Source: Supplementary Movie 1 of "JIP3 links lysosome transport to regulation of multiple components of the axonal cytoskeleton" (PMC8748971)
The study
The authors use human iPSC-derived cortical glutamatergic neurons (i3Neurons) lacking JIP3, a motor-interacting protein thought to couple cargoes such as lysosomes to the microtubule motor dynein. Earlier work had reported altered axonal lysosomes when JIP3 is lost. They ask how lysosome transport relates to the axonal cytoskeleton.

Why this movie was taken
It is the long-term live imaging part of the study, following lysosomes and microtubules together in the same living cells. The cells are JIP3 knockout i3Neurons at day 15 of differentiation, with no drug treatment stated other than the dye. They stably express LAMP1-GFP (green, lysosome marker) and are labelled with a low concentration of SiR-tubulin (magenta, microtubules). Three panels show the same field: green alone on the left, magenta alone in the middle, merge on the right. Airyscan microscopy, one image every 5 min for about 12 h; the printed clock (hr:min) runs from 00:00 to 11:50. Scale bar 5 µm. Playback is 5 frames per second.

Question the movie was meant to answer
How do the distribution of lysosomes and the arrangement of microtubules behave over hours in JIP3 knockout neurons, and is there any relation between the two?

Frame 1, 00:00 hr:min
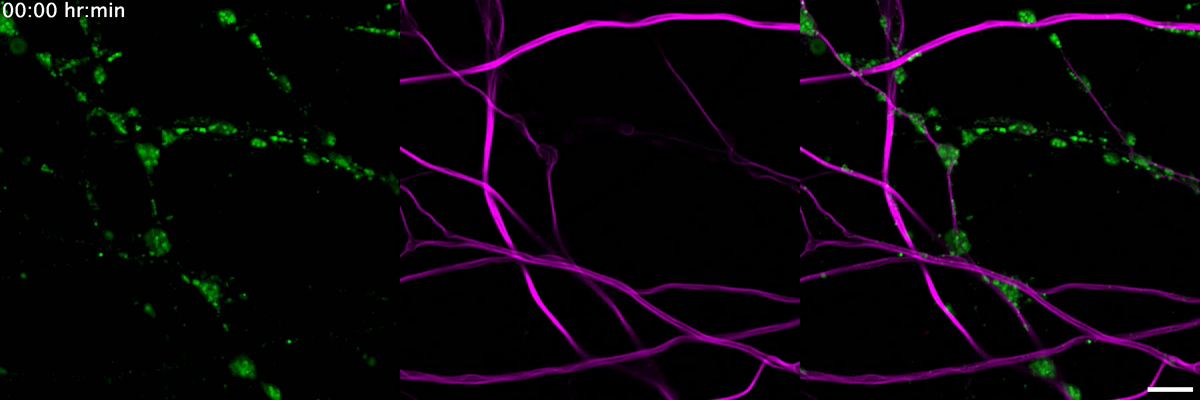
These human cortical neurons extend long axons in which microtubules serve as both scaffold and track. Axonal microtubules normally lie in parallel, plus ends toward the axon tip; kinesins carry LAMP1 organelles outward, and dynein returns them, maturing and acidifying, to the cell body. JIP3 is thought to link such cargo to dynein, so its loss should favour stranding of lysosomes in axons. Since LAMP1 also marks late endosomes and immature lysosomes, the reporter does not prove degradative capacity.

At the start, organelles have already built up: LAMP1-GFP packs focal swellings strung along thin neurites, with smaller puncta between them, while the thick, straight microtubule bundles carry few. Those bundles are probably several axons running together, and weak reporter expression in some of them could contribute to the contrast. In one lysosome-filled swelling, the microtubules leave their tight bundle and bow into a small loop, then rejoin as a thin strand leading to the next swelling. Other swellings show little tubulin signal, so looping does not visibly accompany every accumulation.

One frame cannot give the order of events. Stalled organelles might push microtubules apart, disordered tracks might trap organelles, or both might follow from JIP3 loss. The coming hours test whether they change together; with 5-minute sampling, individual fast runs will be missed.

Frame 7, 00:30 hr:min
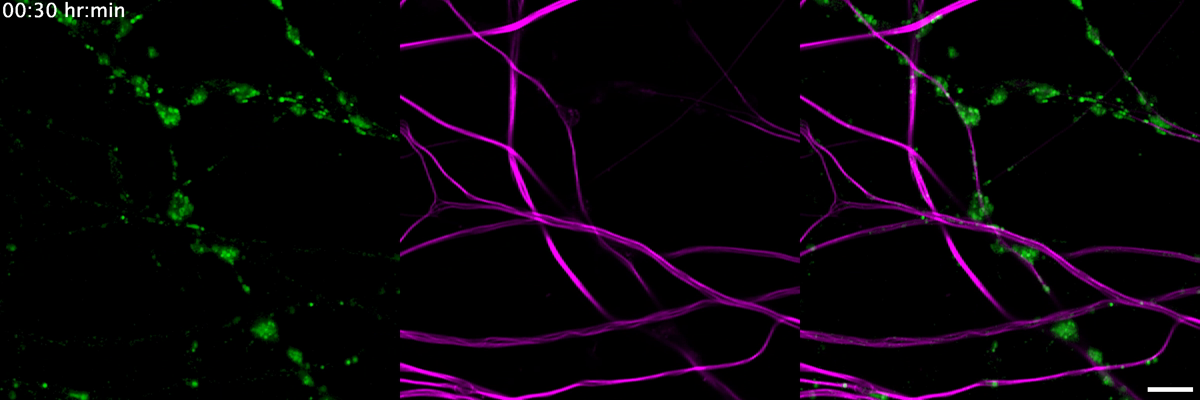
Over this half hour the neurons hold their lysosome stores in place while sparse traffic continues elsewhere. The large LAMP1 swellings stay at the same sites along their thin neurite, and the organelles inside shift only slightly, so they are retained or exchange without net clearance. On the thick microtubule bundles, single puncta occupy different places from one image to the next, suggesting that organelles there still move. Losing JIP3 therefore does not appear to halt all transport, although 5-minute gaps hide direction and motor.

A line of small LAMP1 puncta appears beside one swelling from about 00:10, and by 00:25 to 00:30 a faint, straight tubulin strand is visible along it. This is probably a very thin neurite with few microtubules, either newly extended or drifting into focus.

The microtubule loop in the upper swelling is fainter and less distinct, yet its lysosomes remain. Because the whole field shifts and focus may vary, this does not establish unlooping.

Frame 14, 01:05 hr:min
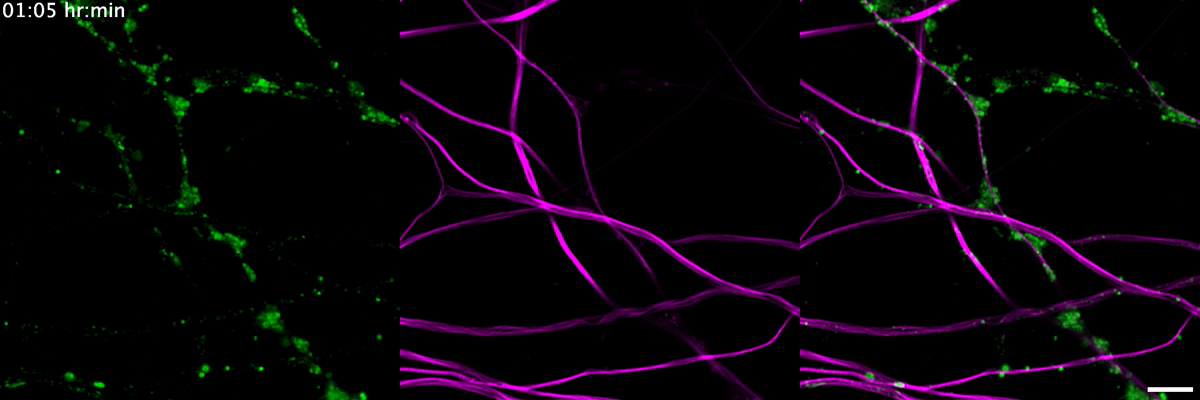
The accumulations stay in place, but they are not static: their lysosomes rearrange within the neurite while its microtubule track stays continuous. The upper LAMP1 swelling changes from a rounded mass into a more irregular one set to the side of the strand. The one below the bundle crossing draws out along its neurite, so organelles may be shifting locally without the store clearing. Tubulin still threads these sites, which argues against a simple break in the track as the reason for retention.

The upper swelling's small microtubule loop is recognizable again around 00:40 to 00:55, so its earlier fading was not lasting unlooping. By 01:05 the strand there looks smoother, though a faint side knot remains and focus could account for the change.

Another tight tubulin loop, at the end of a bundle at the field edge, is now in view, with little LAMP1 in it. It may have drifted in rather than just formed. Puncta on the thick bundles still change position between images, consistent with continued traffic.

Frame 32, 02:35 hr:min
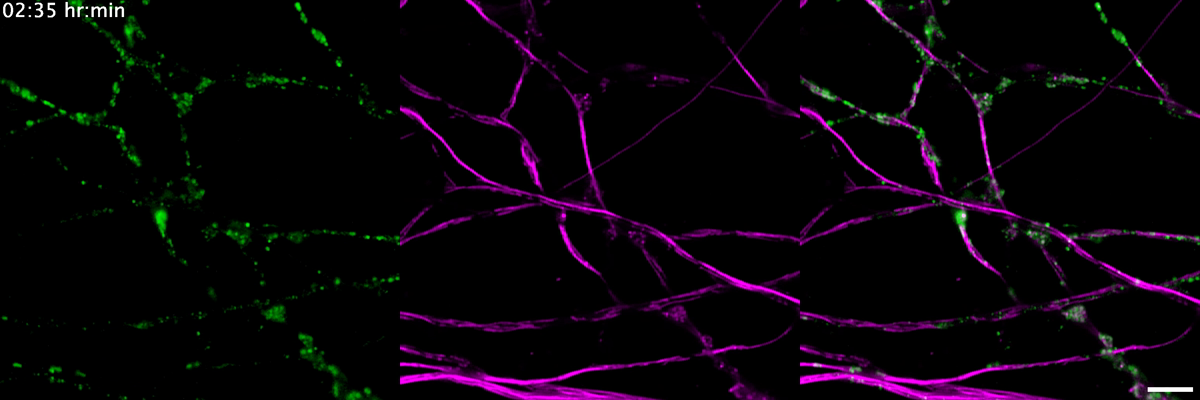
The axons now begin to change more substantially: lysosomes accumulate on a previously sparse thick bundle as its microtubules lose their tight, parallel order. Along the bundle descending to the crossing, LAMP1 roughly doubles between 01:50 and 02:15; the tubulin is clearly thinner, wavy and splayed by 02:20 to 02:35. Lysosome gain is therefore visible first here, though the overlap does not prove cause.

Just below the crossing, the bundle's tubulin appears interrupted from about 01:50. Lysosomes gather at that end by 02:05 and form a dense bulb by 02:35, probably where a tapered or broken track blocks passage. A nearby side branch loses its tubulin and shows a LAMP1-filled tip, which then shortens back toward the bundle, suggesting retraction.

The original swellings meanwhile begin to empty: relative to the rest of the field, the two on the thin upper neurite lose about 40 to 50% of their LAMP1 by 02:35. Their tubulin becomes a granular tangle as they do, so losing lysosomes does not restore straight microtubules here. The widespread fraying suggests real remodelling or early axonal stress, possibly including light or dye effects.

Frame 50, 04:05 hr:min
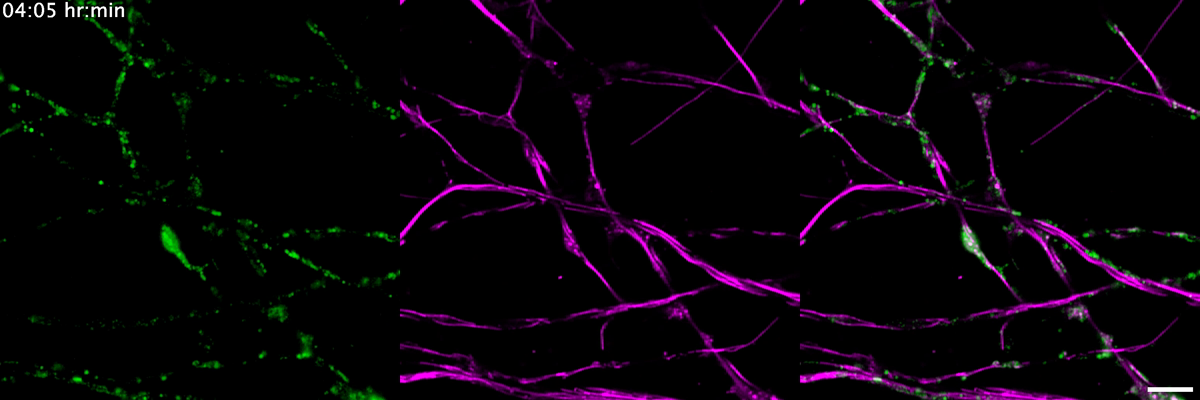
The neurons now rework accumulations that had looked fixed, while microtubules in two thick bundles break up and partly rejoin. Below the crossing, the LAMP1 bulb spreads into a spindle from 02:50, and tubulin strands splay through it. By 03:50 to 04:05 tubulin runs continuously from the crossing to the lower bundle, yet lysosomes stay packed, so a continuous track is not enough to clear them. The original upper swellings keep emptying, to about a third of their starting LAMP1 by 04:05, and remain as tubulin tangles.

The descending bundle and the lysosome-poor lower bundle fall into short fragments at 02:55 to 03:35; the descending one is more continuous by 04:05. Fragmentation therefore does not require local packing.

Between the lower bundles, LAMP1 puncta gather from 02:50, and a compact tubulin knot is visible among them from 03:20. Between 03:50 and 04:05 the knot gives way to a short strand and most of the puncta leave, so crowding and disorder resolve together; which led is unresolved.

Microtubules in the long thin neurite reach the crossing at 02:50 and 03:30 and are missing from its far end in between and at 04:05. They probably grow and shrink within a neurite that stays in place.

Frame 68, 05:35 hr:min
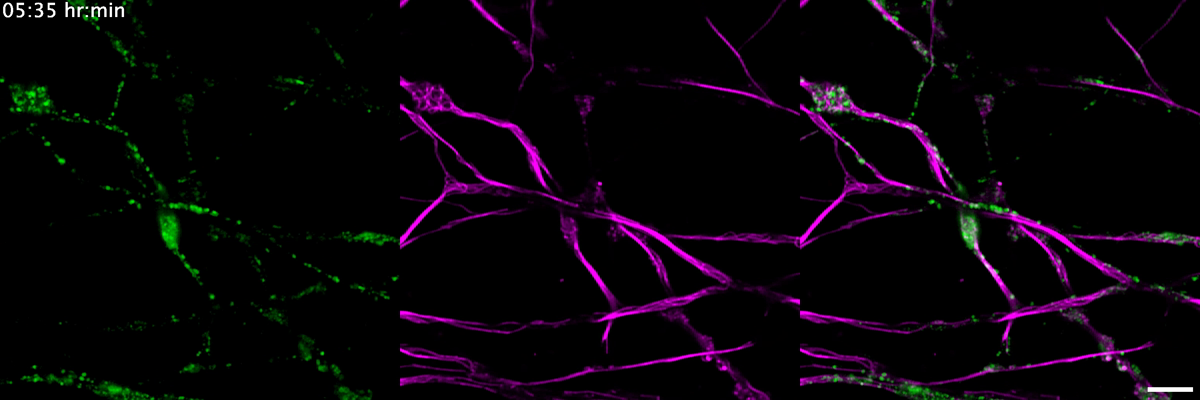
The neurons now form their clearest joint change yet: a large swelling in which packed LAMP1 organelles sit among microtubules spread into a mesh. LAMP1 gathers at the field edge by 04:35, and by 04:50 the swelling occupies the upper-left neurite, then advances slightly inward. It may have slid along the axon rather than formed here, so its origin is unresolved. Its microtubules reconverge into a strengthening bundle, again showing retention without a break.

Below the crossing, the bulb is reversible. Lysosomes draw out along tight, straight tubulin by 04:35, then repack into a bulb as the tubulin within becomes a mesh, suggesting crowding and disorder rise and fall together.

The thick bundle's bend is a counterexample: microtubules form a small loop at 04:50, then splay into a web with few lysosomes. Local packing is therefore not required for looping, although weak reporter expression there could hide organelles. Two upper connecting neurites lose most tubulin signal while LAMP1 puncta persist, consistent with track loss or a focus change.

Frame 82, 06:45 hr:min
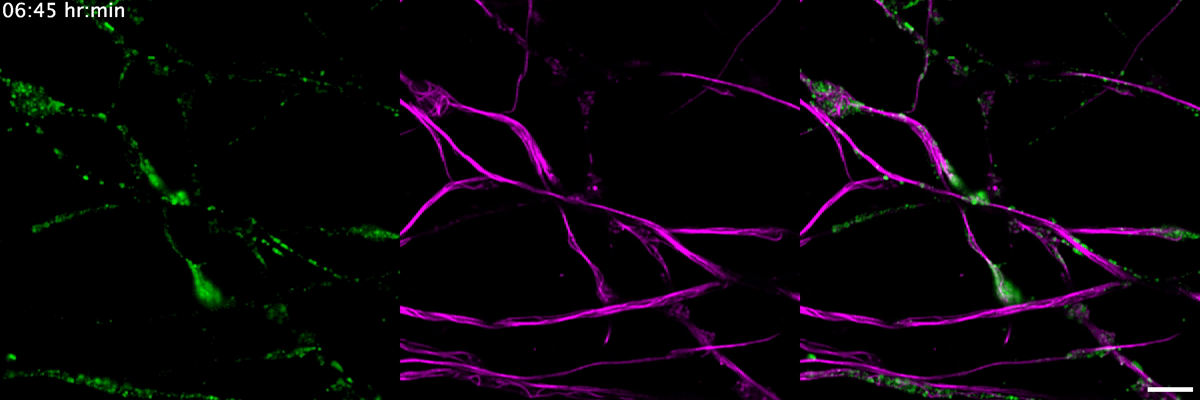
The neuron moves its packed lysosome store along the neurite, and the microtubule disorder moves with it. The LAMP1 bulb below the crossing lengthens from 05:45 but stays put until 06:05, then shifts about 8 µm to the lower bundle by 06:15. At 06:10 lysosomes already crowd beside a still fairly compact bundle at the new site, which opens into a mesh at 06:15; the old site is left with a thinner, tighter strand, apart from a small split. Lysosomes therefore arrive first here, by one image. Net movement near 1 µm per minute is far slower than a sustained motor run and suggests a travelling swelling or many short, interrupted runs.

The lower bundle that had fragmented now regains continuous strands along most of its length by 06:05 to 06:45, again with few lysosomes, so track loss there was reversible.

Lysosomes also collect along the descending bundle and at the crossing. The left side branch fills with LAMP1 while its tubulin fades, perhaps through track loss or focus change. Conversely, the lysosome-poor web at the thick bundle's bend tightens by 06:35, so disorder can resolve without visible lysosome clearance.

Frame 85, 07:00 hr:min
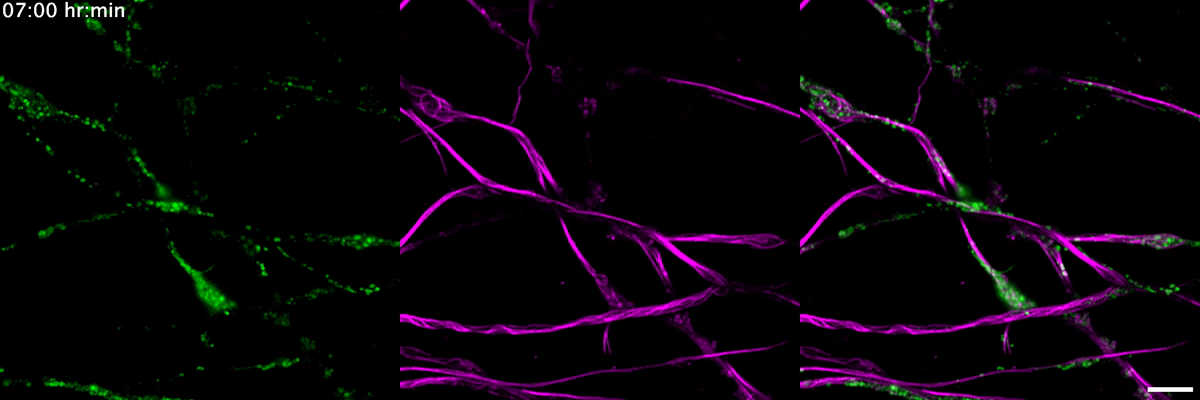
The neurons now hold the relocated lysosome store in place, and its microtubules stay disordered with it. LAMP1 organelles remain packed against the lower bundle and spread slightly back up their neurite, while the strand feeding the swelling stays tight and frays only where they crowd. A thin LAMP1-positive, tubulin-poor thread projects from its neck by 07:00, probably a filopodium or membrane tubule.

Near the field edge, lysosomes are already packed around the tapered end of the right-hand bundle at 06:45 to 06:55, and by 07:00 the microtubules open into a loop around them. In the upper-left swelling, the mesh resolves into a more distinct coil without lysosome clearance. Where the descending bundle meets the crossing, the LAMP1 cluster at the bundle's end fades while its neighbour on the thick bundle lengthens, probably as organelles pass between them.

In the long thin neurite, tubulin reaches the crossing for a single image at 06:50 and has gone from almost the whole stretch by 06:55, while LAMP1 puncta still mark the path. Growth and loss of a few microtubules would fit this.

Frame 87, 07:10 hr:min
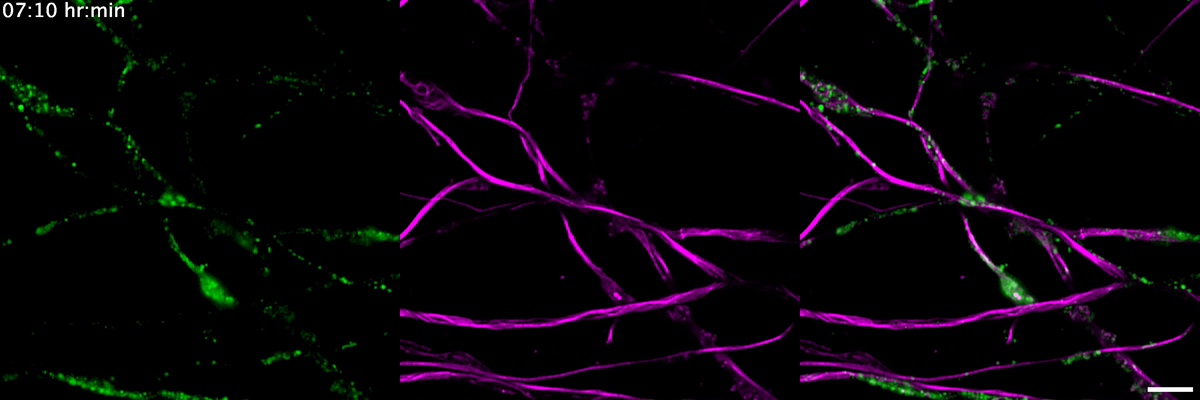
The neurons keep their lysosome stores but rearrange the microtubules around them within minutes. Beside the lower bundle, the LAMP1 swelling rounds up and its thin thread shortens to a knobbly stub, probably a retracting protrusion. The open tubulin mesh inside gives way to one and then two bright spots, perhaps a tight coil seen end-on, although dye held in organelles could look the same.

At the right-hand bundle's end, the smooth loop collapses by 07:05 into frayed strands and a fine mesh, and LAMP1 organelles stay crowded among them through 07:10. The form of the disorder changes, but packing and disorder remain together.

The thin upper connecting neurite loses tubulin along its last few micrometres at 07:05 and regains it by 07:10. LAMP1 puncta along that stretch stay sharp while the tubulin is missing, which favours loss and regrowth of a few microtubules over a focus shift. A kinked, LAMP1-poor strand near the left branch also becomes visible.

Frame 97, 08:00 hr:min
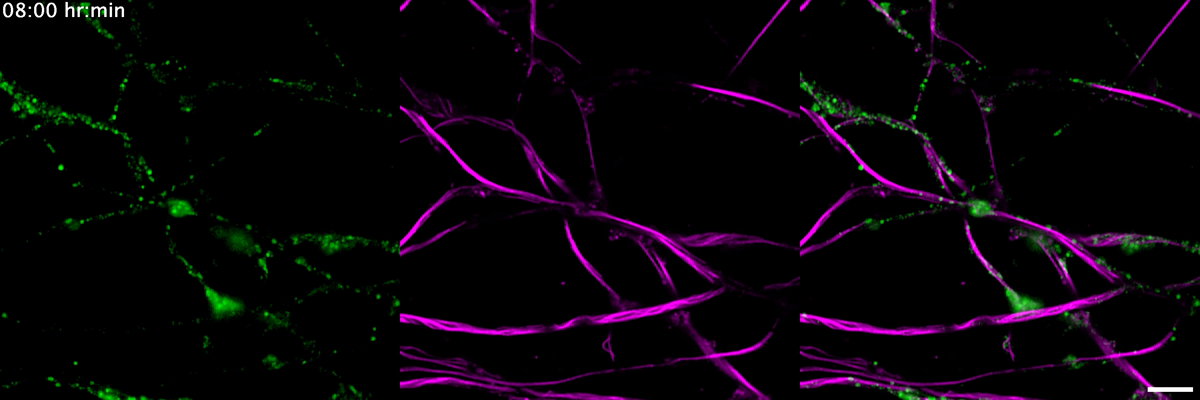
The neurons now unpack the upper-left lysosome store as its microtubules uncoil, and pack a new one elsewhere. The upper-left coil loosens from 07:35, with two open rings still visible at 07:50; LAMP1 already stretches along the neurite then, and by 08:00 forms a long tapering band with straighter tubulin strands. Crowding and looping resolve together, again without a clear leader. On the right-hand bundle the reverse occurs: LAMP1 packs inward from the field edge by 07:20 as its microtubules open into a kinked mesh, later lengthening into wavy strands.

On the neurite between the lower store and the thick bundle, LAMP1 builds up from about 07:15 into a rounded, slightly defocused mass, nearly doubling by 07:45, while its tubulin strands stay fairly straight. There and at the crossing, packing does not require obvious looping.

Tubulin in the long thin neurite reaches the crossing by 07:25, having spanned less than 3 µm of this stretch at 07:20, and is mostly gone by 08:00. Over 3 µm per minute suits microtubule growth in an existing neurite: EB3 comets in human iPSC-derived axons average about 12 µm per minute (PMC11699562).

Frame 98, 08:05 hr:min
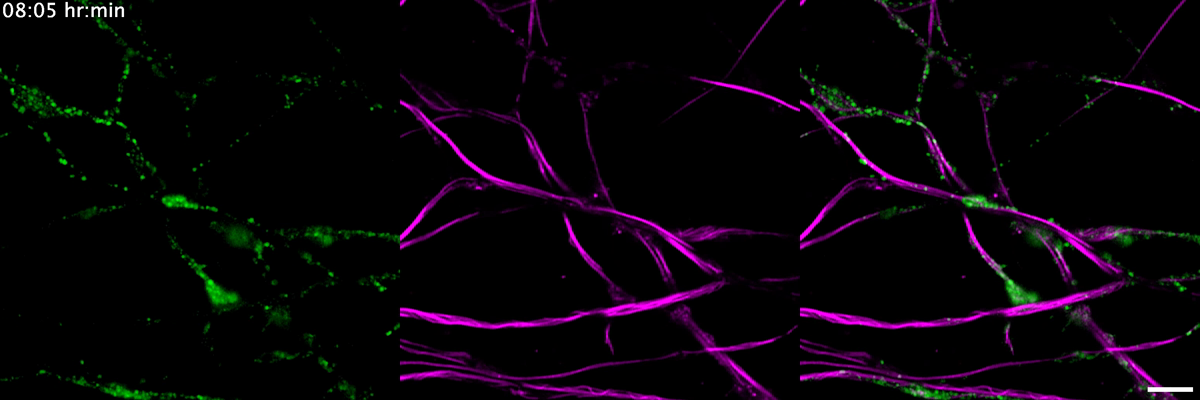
The neurons begin spreading out the lysosome store at the crossing: within five minutes the rounded LAMP1 cluster flattens along the thick bundle and sends a row of organelles several micrometres down it. The tubulin there is tight and straight, so this looks like organelles moving onto a usable track, or a swelling relaxing. The lower store barely changes, so the release is local.

A small microtubule loop beneath the lower bundle straightens into a short strand while holding only a few LAMP1 puncta, another sign that looping and uncoiling need no large lysosome pack. In the upper-left neurite, by contrast, LAMP1 regathers from a band into a looser spindle without a clear coil returning.

The thin upper-right strand regains about 5 µm of tubulin toward the crossing, at about 1 µm per minute, along a path LAMP1 puncta already marked, which again fits regrowth in an existing neurite.

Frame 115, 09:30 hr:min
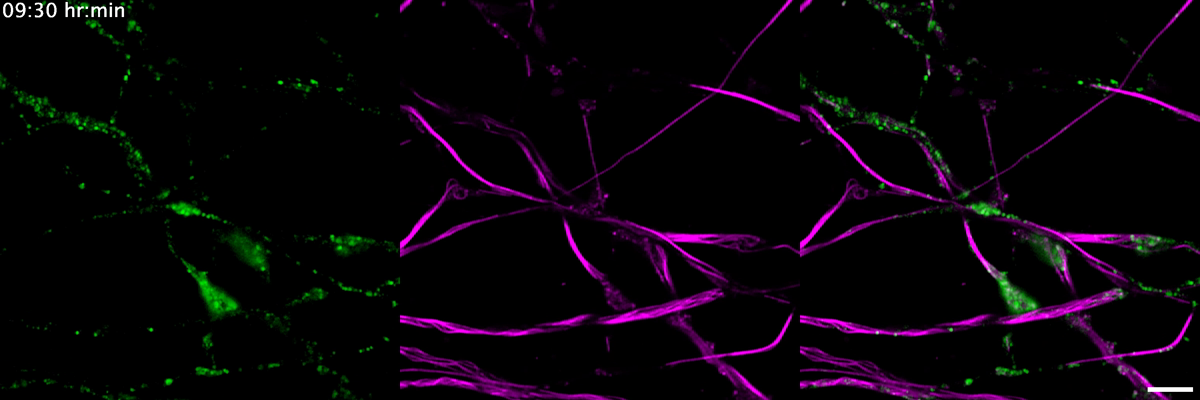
The neurons tighten microtubules where lysosomes move away, but also coil them where few lysosomes are visible. In the right-hand neurite, LAMP1 organelles shift outward and the vacated mesh closes into a tight bundle by 09:30, with open strands remaining around the displaced store. Beneath the lower bundle, the short strand is sharply kinked at 08:25 with almost no LAMP1 and hooks again at 08:55; organelles crowd there only at 09:05 to 09:20, when the tubulin splays and then fades. Bending comes before packing here.

At the left bundle's bend, microtubules kink by 08:50 and form a loop by 09:00 that persists with little LAMP1, so local packing is probably not required for coiling.

Tubulin in the thin upper-right neurite spans the gap to the crossing at 08:10 and, with losses in between, several more times to 09:30, while LAMP1 puncta become more frequent along it. The store beside the lower bundle thins at 08:35 but refills, while the one on its neighbour keeps growing and the crossing store stays compact, so the release there at 08:05 was only partial.

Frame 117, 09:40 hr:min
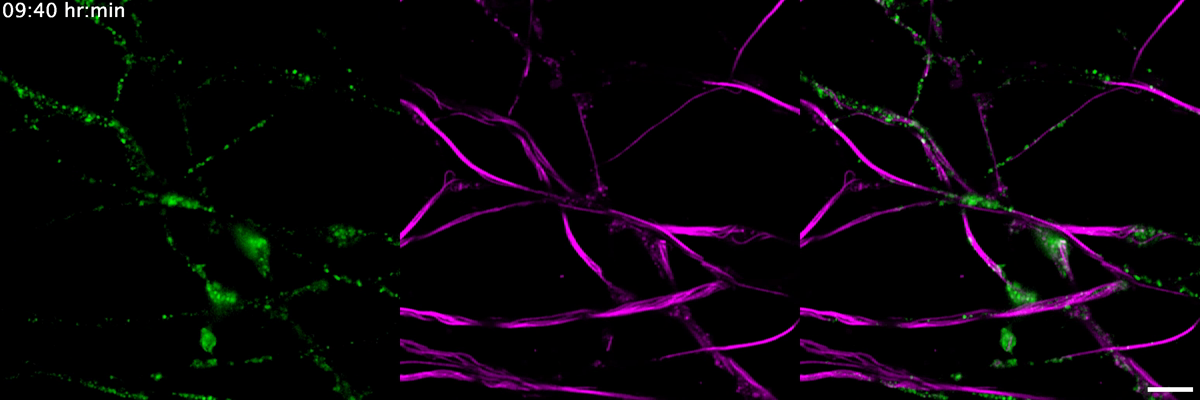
The neurons shrink one lysosome store while building another just past it, probably by passing organelles along a neurite that runs beneath the lower bundle. LAMP1 at the lower store contracts from a broad cone to a compact cluster, losing about 40%, nearly all by 09:35. The strand entering it is then thin and tight, again linking emptying with tightening. Beneath the bundle, the small LAMP1 cluster grows into a rounded bulb by 09:40, one image after the loss and with about half the amount lost. Its tubulin remains a short, nearly straight strand, so lysosomes can pack before obvious coiling appears. The link between the two stores is hidden, so the transfer is inferred.

The thin upper-right strand loses roughly 14 µm of tubulin by 09:35, then regains about 10 µm by 09:40. About ten sharp LAMP1 puncta line its path while the tubulin is absent, so this looks like microtubule loss and regrowth in a neurite that stays in focus. The lysosome-poor loop at the left bundle's bend persists.

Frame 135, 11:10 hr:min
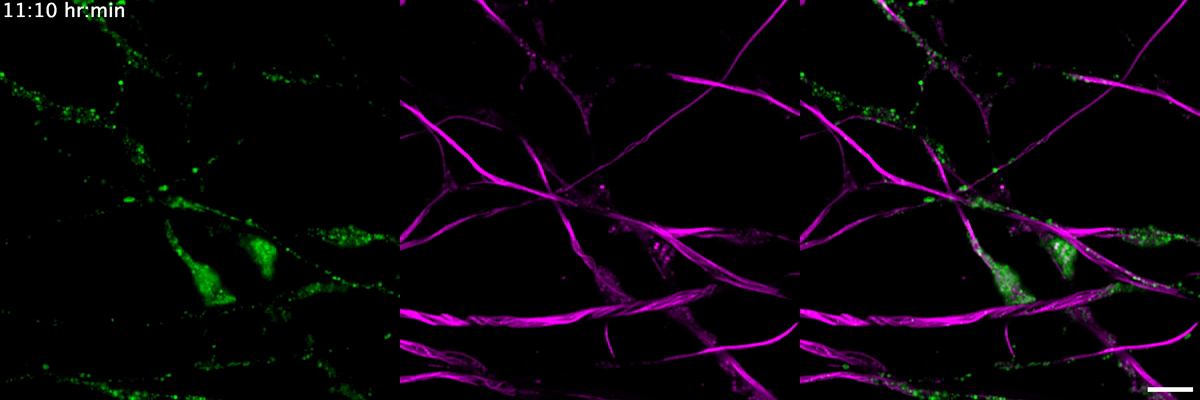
The neurons refill the lysosome store beside the lower bundle and, later, empty the one just beneath it. LAMP1 in the lower store rises by about 60% between 10:25 and 10:40, while the bulb beneath is nearly unchanged, so this first gain must come from elsewhere, probably from up its own neurite. A second rise from 10:45 to 10:55 coincides with the bulb's emptying, which leaves a thin, smooth tubulin strand, so part of the transfer inferred at 09:40 may reverse. The store ends as a large LAMP1 spindle, and the strand entering it spreads into a faint mesh. Crowding and splaying again move together; the hidden connection leaves the transfer unproven, and the direction relative to the cell body is unknown, so no motor can be assigned.

The neighbouring store keeps filling to about 10:45. Its straight tubulin strand gives way to bright spots by 10:10, perhaps coils or dye in organelles. At the crossing, LAMP1 thins as the descending bundle tightens into a nearly continuous strand. Meanwhile the left bend's lysosome-poor loop resolves into a small web, so disorder there still changes without visible packing.

